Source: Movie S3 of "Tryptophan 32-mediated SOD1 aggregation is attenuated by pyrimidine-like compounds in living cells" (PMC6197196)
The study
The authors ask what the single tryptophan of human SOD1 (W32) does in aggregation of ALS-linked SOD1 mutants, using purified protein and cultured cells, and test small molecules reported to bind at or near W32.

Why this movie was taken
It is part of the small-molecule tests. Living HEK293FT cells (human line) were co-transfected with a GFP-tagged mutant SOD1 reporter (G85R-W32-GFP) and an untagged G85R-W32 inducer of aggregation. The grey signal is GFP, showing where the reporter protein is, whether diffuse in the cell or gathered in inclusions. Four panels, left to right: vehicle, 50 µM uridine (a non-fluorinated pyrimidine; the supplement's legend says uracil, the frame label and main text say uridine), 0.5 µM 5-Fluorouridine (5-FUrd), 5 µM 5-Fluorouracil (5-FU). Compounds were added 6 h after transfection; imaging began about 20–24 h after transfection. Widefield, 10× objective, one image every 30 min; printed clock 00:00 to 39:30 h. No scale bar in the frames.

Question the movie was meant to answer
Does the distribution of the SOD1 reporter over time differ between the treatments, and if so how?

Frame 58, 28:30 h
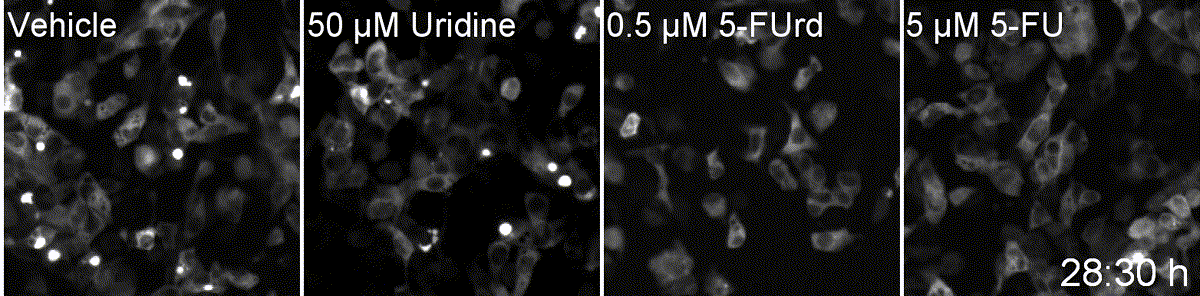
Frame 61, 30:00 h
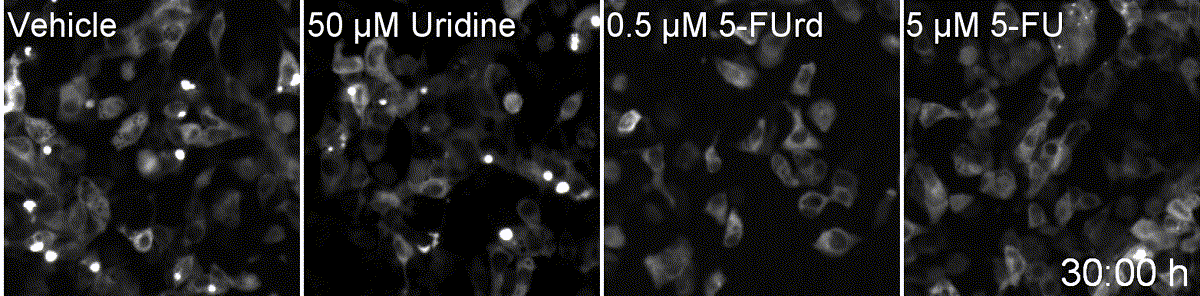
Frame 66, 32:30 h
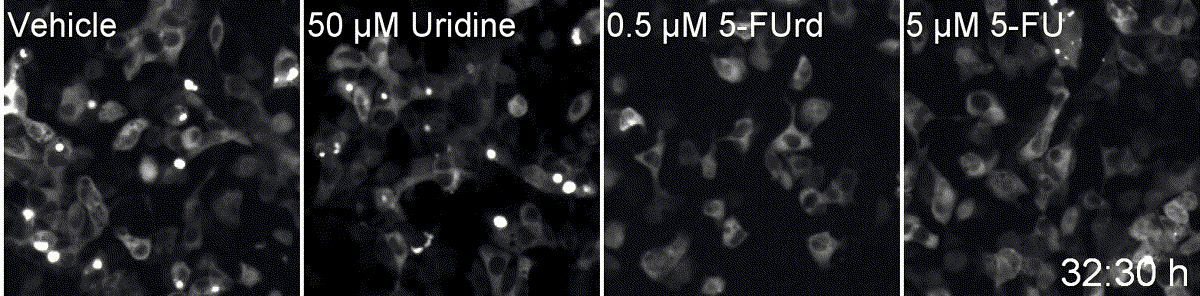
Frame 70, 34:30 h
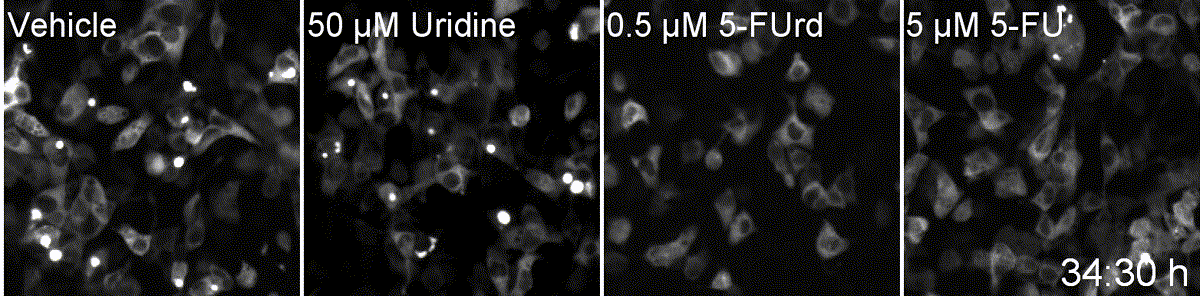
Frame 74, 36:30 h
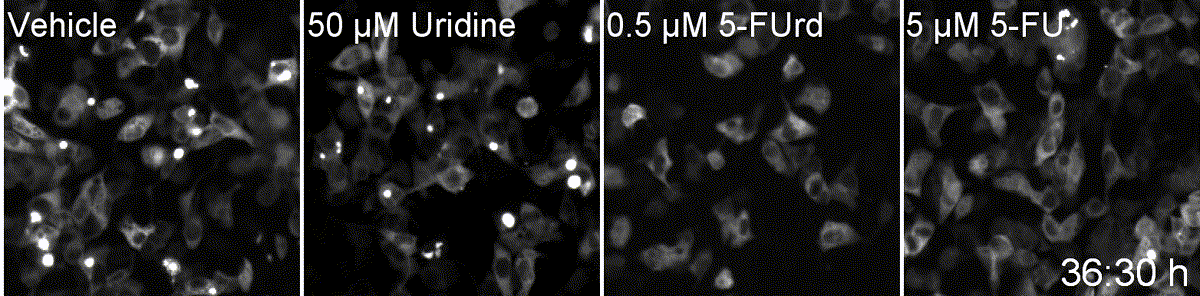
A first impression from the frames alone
A round inclusion grows for hours where no clear host cell is visible, and neither bright neighbour dims. Seen: a spot appears at about 28:00 h in a nearly dark gap, brightens to saturation by about 32:30 h, stays round and single, and remains beside the large cell to 39:30 h. The diffuse neighbours do not visibly lose signal. This growth is slower than the 1 to 2 h conversions elsewhere. Inference: a very dim host cell may keep feeding it with newly made protein, it may sit in a thin process of a neighbour, or it may be outside the cells. A supply-limited inclusion would explain the slow, steady growth.

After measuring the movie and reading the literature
Inclusion grows on a dim, overlooked cell body
One bright clump of ALS-linked SOD1 protein that seemed to grow in an empty gap lies on a faint cell body hidden by the display contrast, and grows at a speed within the usual range for that movie.

Two tests the finding needs cannot be run (who owns the spot, by membrane marker; what feeds it, by translation block), and a third, host depletion, gave contradictory results. What follows is therefore limited to one event and to what is seen.

The spot is real. It is first detected at 28:00 h, stays single and round, and is trackable to the last frame. Its fitted flux rises about sixfold in 3 h before the display clips, and its width does not shrink, so it did not simply come into focus. The two bright neighbours brighten slightly instead of dimming. So far the first reader is right.

The missing host is a matter of contrast. Stretching the dark range shows a faint body in the gap several frames before the spot, with a hollow that resembles a nucleus, and the spot forms over it. Its lower part is two to three times brighter than empty background. The movie is dithered to few grey levels, which hides such cells. Whether this is a separate cell (about 0.65) or a lobe of the large one (about 0.25) is inferred; both make an ordinary intracellular inclusion.

The growth is not unusually slow. It took 3.5 h; 16 of 25 vehicle tracks, this one included, took as long or longer. Six of 25 did convert within 2 h, so the fast events the reader noticed exist but are the minority. Starting in dim surroundings is also common: 10 of 25 vehicle and 10 of 21 uridine tracks. Movies S1 and S2 show rises over hours too, although I did not check hosts there.

Does the faint cell lose what the spot gains? A mask of the faint region falls from about 17-21k to 10-13k, but bright cells move into it and a control skirt also fell. A uniform ring test went the other way: +41% here, and a fall above 10% in only 3 of 25 vehicle and 1 of 21 uridine tracks, fewer than spot-free controls. Glow from the inclusion contaminates that ring. I therefore claim no depletion, and supply from new synthesis stays open and untested.

The source paper counts inclusions and shows stills (Figs 3-5), without single-inclusion growth in what I read. Hours-long growth of inclusions is known in HEK293-type cells for polyglutamine, with cytosol depletion, and in yeast, with growth set by cytoplasmic concentration. My verdict is an ordinary inclusion on an overlooked dim cell body; nothing biologically new remains.

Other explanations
(1) Lobe or process of the large bright cell, about 0.25, equally ordinary. For: continuous with it in many frames. Against: the separate hollow like a nucleus (frames 55-56). The large cell does not lose signal, but expression gain could hide a loss.
(2) Supply-limited growth by newly made protein (a mechanism, compatible with the main reading or rival 1). For: nearly linear flux; no net depletion in ring tests in 22 of 25 vehicle events. Against: no direct evidence; the masked faint pool (17-21k, skirts included) is larger than the flux reached before clipping (11.3k), so it is not required. Needs a translation block; cannot be run. About 0.3.
(3) Object coming into focus, about 0.03. Against: width goes from 2.5 to 2.9 px while flux rises sixfold.
(4) Extracellular or released clump, about 0.05. Against: gradual rise in place over a faint body. It cannot be formally excluded without a membrane marker.
(5) Movie artefact, below 0.01: no duplicated frames, and dithering cannot make an object tracked for 24 frames.

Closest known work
Nearest, PMC6322900 (opened): in live Flp-In T-REx293 cells EGFP-polyQ perinuclear aggresomes grow over about 16 h and deplete the cytosol. Same: HEK293-type cells, hours-long growth of an inclusion. Differs: polyQ, inducible line, confocal/SIM with a model; depletion was shown there, while here it was not established.
PMC8368079 (opened): yeast mutant huntingtin; growth for hours at a rate set by cytoplasmic concentration, with cytoplasm replenished by synthesis. It is the published form of the supply question.
PMC11285818 (opened): SOD1-G85R-AcGFP in U2OS and NSC-34, inclusion onset by time-lapse; no growth curve in the passages read.
PMC5466347 (opened): TDP-43 aggregates grow, then are released when the cell collapses; precedent for rival 4.
PMC3011017 (opened): stable polyQ inclusions beside a mobile soluble pool.
Left as new: only a crude growth-time figure for SOD1 inclusions in this movie; no new biology.

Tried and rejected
Host depletion as evidence: mask fall at this spot contradicted by a ring rise of 41% and by the panel-wide ring test (3 of 25 and 1 of 21 fell by more than 10%; spot-free controls 31% and 34%). The oval cell's control skirt fell too, 26.5 to about 14, while the large cell's left side rose. No positive case for depletion was found, so this test does not decide.
Spot signal after frame 64: clipped. Saturation criterion for S1: found no tracks because small spots never reach it; replaced by time to 90% of each track's maximum. The upper-lobe box is noisy because the cell edge crosses it. The automatic tracker makes linkage errors (rises of 17-18 h are probably composite), so the rise times are approximate. Not possible here: membrane marker, z-stack, translation block, unclipped raw data.

